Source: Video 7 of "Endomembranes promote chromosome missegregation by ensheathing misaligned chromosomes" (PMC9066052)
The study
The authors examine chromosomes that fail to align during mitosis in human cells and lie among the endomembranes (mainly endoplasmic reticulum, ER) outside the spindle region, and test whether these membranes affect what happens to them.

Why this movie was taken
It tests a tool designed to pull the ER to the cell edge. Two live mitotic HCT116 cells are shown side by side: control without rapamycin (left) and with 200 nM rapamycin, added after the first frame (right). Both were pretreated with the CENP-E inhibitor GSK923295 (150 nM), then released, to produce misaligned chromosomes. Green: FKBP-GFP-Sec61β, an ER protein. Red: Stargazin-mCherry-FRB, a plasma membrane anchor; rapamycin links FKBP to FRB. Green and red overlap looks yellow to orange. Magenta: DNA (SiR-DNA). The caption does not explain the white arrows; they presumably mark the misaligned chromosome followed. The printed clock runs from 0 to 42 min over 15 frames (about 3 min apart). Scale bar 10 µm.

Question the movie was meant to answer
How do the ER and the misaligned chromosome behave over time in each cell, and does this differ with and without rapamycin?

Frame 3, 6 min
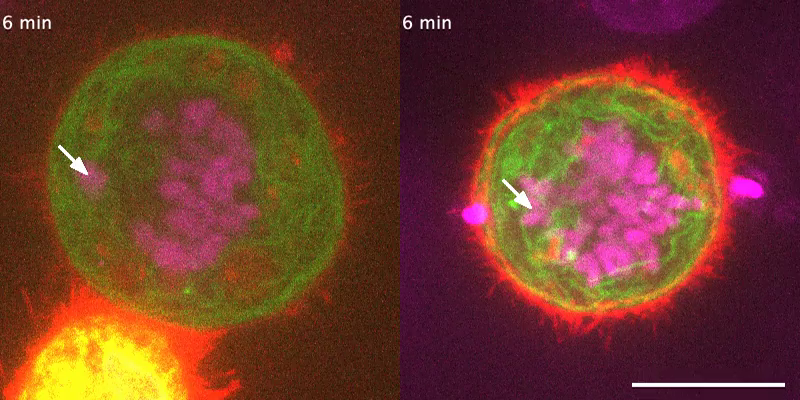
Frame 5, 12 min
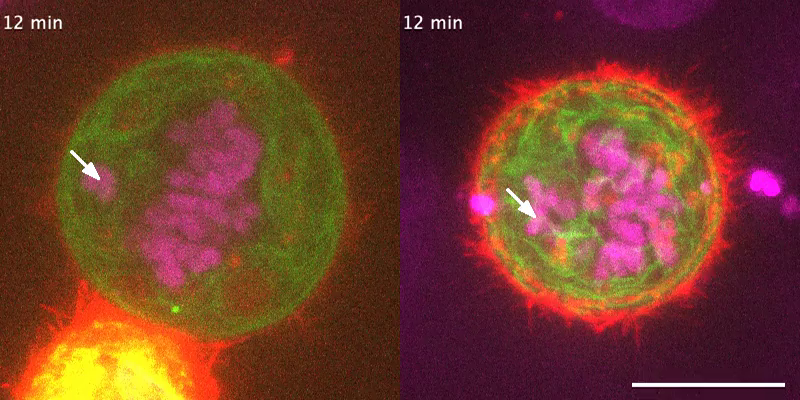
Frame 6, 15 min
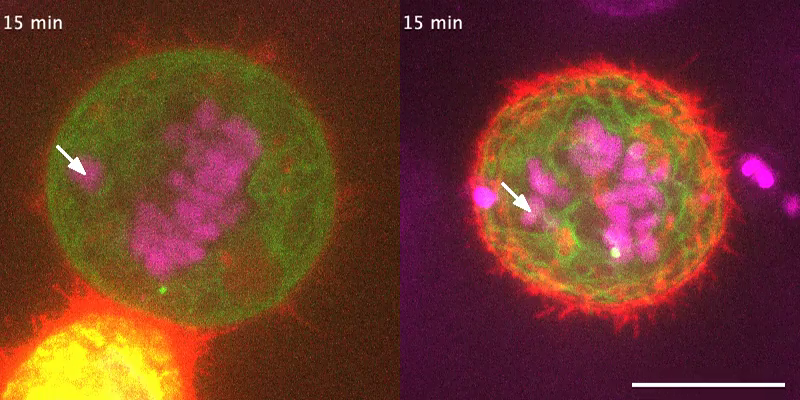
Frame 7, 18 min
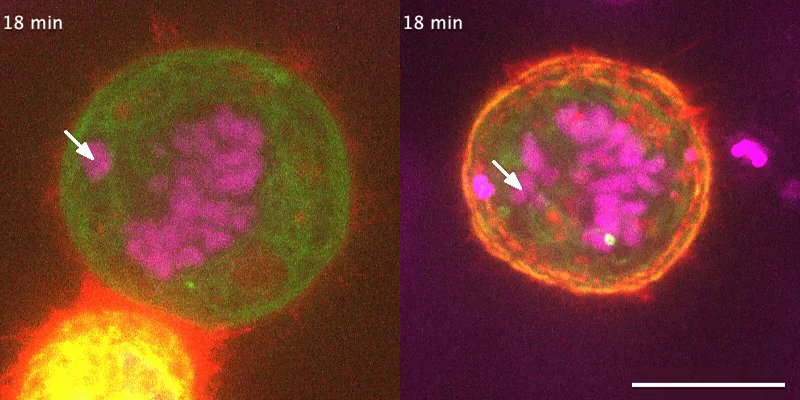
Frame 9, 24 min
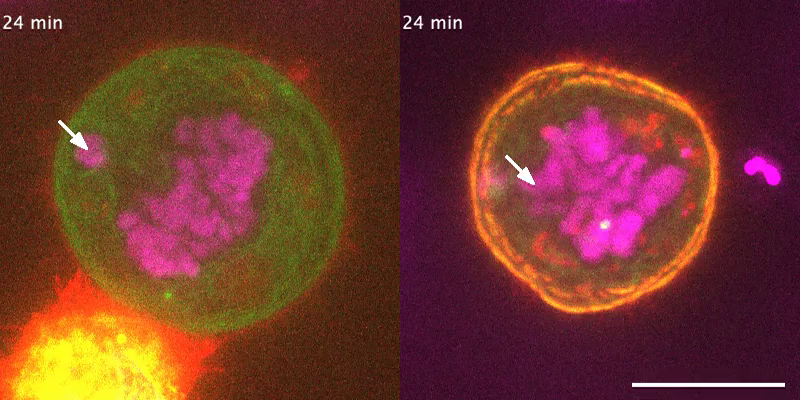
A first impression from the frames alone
Surface protrusions disappear as ER docks, either by retracting or by losing their Stargazin label. Seen: a dense fringe of Stargazin-labelled protrusions surrounds the cell through 15 min, is nearly gone at 18 min and does not return, while control protrusions are sparse throughout. Inference, two different mechanisms: captured ER flattens the membrane or loosens its link to cortical actin, so protrusions collapse; or ER-bound Stargazin is trapped in the cell body because ER cannot enter thin protrusions, which drains the label and leaves them present but invisible. The second would mean the tether redistributes its own anchor. The first would mean the tool changes cell-surface mechanics, which could itself affect the spindle.

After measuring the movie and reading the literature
Surface spikes fade when ER docks underneath
In the one treated cell filmed, the bright fringe of fine surface spikes collapsed in the same three-minute interval in which the endoplasmic reticulum was pulled to the cell edge; whether the spikes lost their fluorescent label or really disappeared is not settled.

What cannot be settled comes first. There is one treated cell, no rapamycin control lacking the ER bait, no second membrane or actin marker, no z-stack, and the treated rim is partly clipped. Cause and mechanism are therefore untested.

What is seen is clear. In 1 of 1 treated cell a dense fringe of Stargazin-labelled spikes persists through 15 minutes and collapses by 18. Bright spikes 0.65 um outside the membrane fall from 15-19 per frame to 4, 4 and 1 at 18, 21 and 24 min and do not recover. ER reaches the rim in the same interval (green rim-to-interior ratio 0.72 to 1.04).

Several measurements temper this. At a fixed threshold, weak stubs near the base number 23 before and 22 just after, then 16, and a few bright spikes appear as late as 27 min. The control has few bright spikes, but its anchor is five times dimmer and its relative fringe light is comparable or stronger. Its fringe also fades, gradually. The field moved 16-18 pixels in the critical interval, and DNA sharpness dipped about 10% at 21-27 min, although it recovered while the spikes stayed absent.

To separate the two proposed mechanisms I rescaled and thinned the early frames and compared them with later ones. Losing spikes at unchanged brightness leaves far too few weak stubs. Uniform dimming to 40-50% fits near the cell but predicts 9-11 stubs at 1.4 um, where 5.5 are seen. Dimming and shortening, or loss of long spikes, are both needed. Label lost from the fringe is only partly matched by a gain at the rim (about 102 units against 23), though clipping could hide the rest.

Label-independent evidence is thin: the paper's rapamycin EM slice shows fewer protrusion profiles than the control slice, one each, judged by eye. In Fig. 6C a bright fringe is present in only 1 of 2 controls. I put label drain at 45% as the main cause, true loss at 35%, and disturbance or unrelated change at 20%.

The source paper displays this movie in Fig. 7A but does not discuss the spikes. The nearest opened work shows front protrusions retracting when ER is attached to the membrane by light in migrating cells (PMC11236710). What remains new is the timing in a single mitotic cell. It is a caveat for the tool; any effect on the spindle or chromosome rescue is speculation.

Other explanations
The main causes are treated as exclusive; label drain 45%, the rest below.
1. True retraction or flattening as main cause, about 35%. For: outer ends lost faster than uniform dimming predicts; extent p90 19.5 to 15.5 to 12.5 px at 15, 18, 30 min; fewer profiles in the rapamycin EM slice; precedent in migrating cells. Against: many weak stubs remain; fixed thresholds make dim spikes look short; EM is one slice per condition at different slice numbers, with a neighbour pressed on the rapamycin cell.
2. Stage or sample disturbance, or changed optical plane, about 12%. For: 16-18 px shift in that interval and a later 10% dip in DNA sharpness. Against: radius stable, spikes still absent after sharpness recovers, ER docking independently visible.
3. Rapamycin itself, mitotic progression or bleaching, about 8%. For: control fringe also fades; no rapamycin-without-bait control. Against: the treated change is a step about 15 min after addition, with rim brightness steady, whereas the control drifts.

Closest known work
Nearest: PMC11236710 (opened): light-induced ER-PM contacts made with SEC61beta and a CAAX anchor at the front of migrating RPE-1 cells are followed by retraction of the front protrusion. Same: forced SEC61beta-to-membrane attachment and protrusion loss. Different: interphase front protrusions, not fine spikes on a rounded mitotic cell; anchor depletion not described in the passages read.
PMC12244557 (opened): later paper with the same ER bait and a Stargazin anchor in HCT116; ER becomes glued to the plasma membrane, inducible tethers may distort contacts. Surface spikes not mentioned in the passages read.
PMC8995094 (opened by keyword): natural and artificial tethers enlarge cortical ER and E-Syt2 and MAPPER-L reduce calcium entry; no protrusion passage returned.
PMC13523554 (opened by keyword): inducible ER-PM contacts sort membrane proteins by gap width; no protrusion passage returned.
Left as new: the timing of fringe loss at ER docking in one mitotic cell.

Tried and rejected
High-gain view saturated. Registration on the green edge was replaced because that edge moves outward relative to the red ridge when ER docks, exaggerating the step (replaced in 31, 35). Noise-scaled thresholds were replaced by fixed ones for the weak-stub count. A long filament near 305 degrees looked as if it dimmed in place (22.5, 19.1, 12.5 at 12-18 min), but from 18 min it lies within or near the range of other windows (4-15 at 18 min), so it is not evidence. Pure loss of spikes at unchanged brightness, and pure uniform dimming, each fail to fit alone. Searches found no direct report of spike or microvillus loss on ER tethering in mitosis.

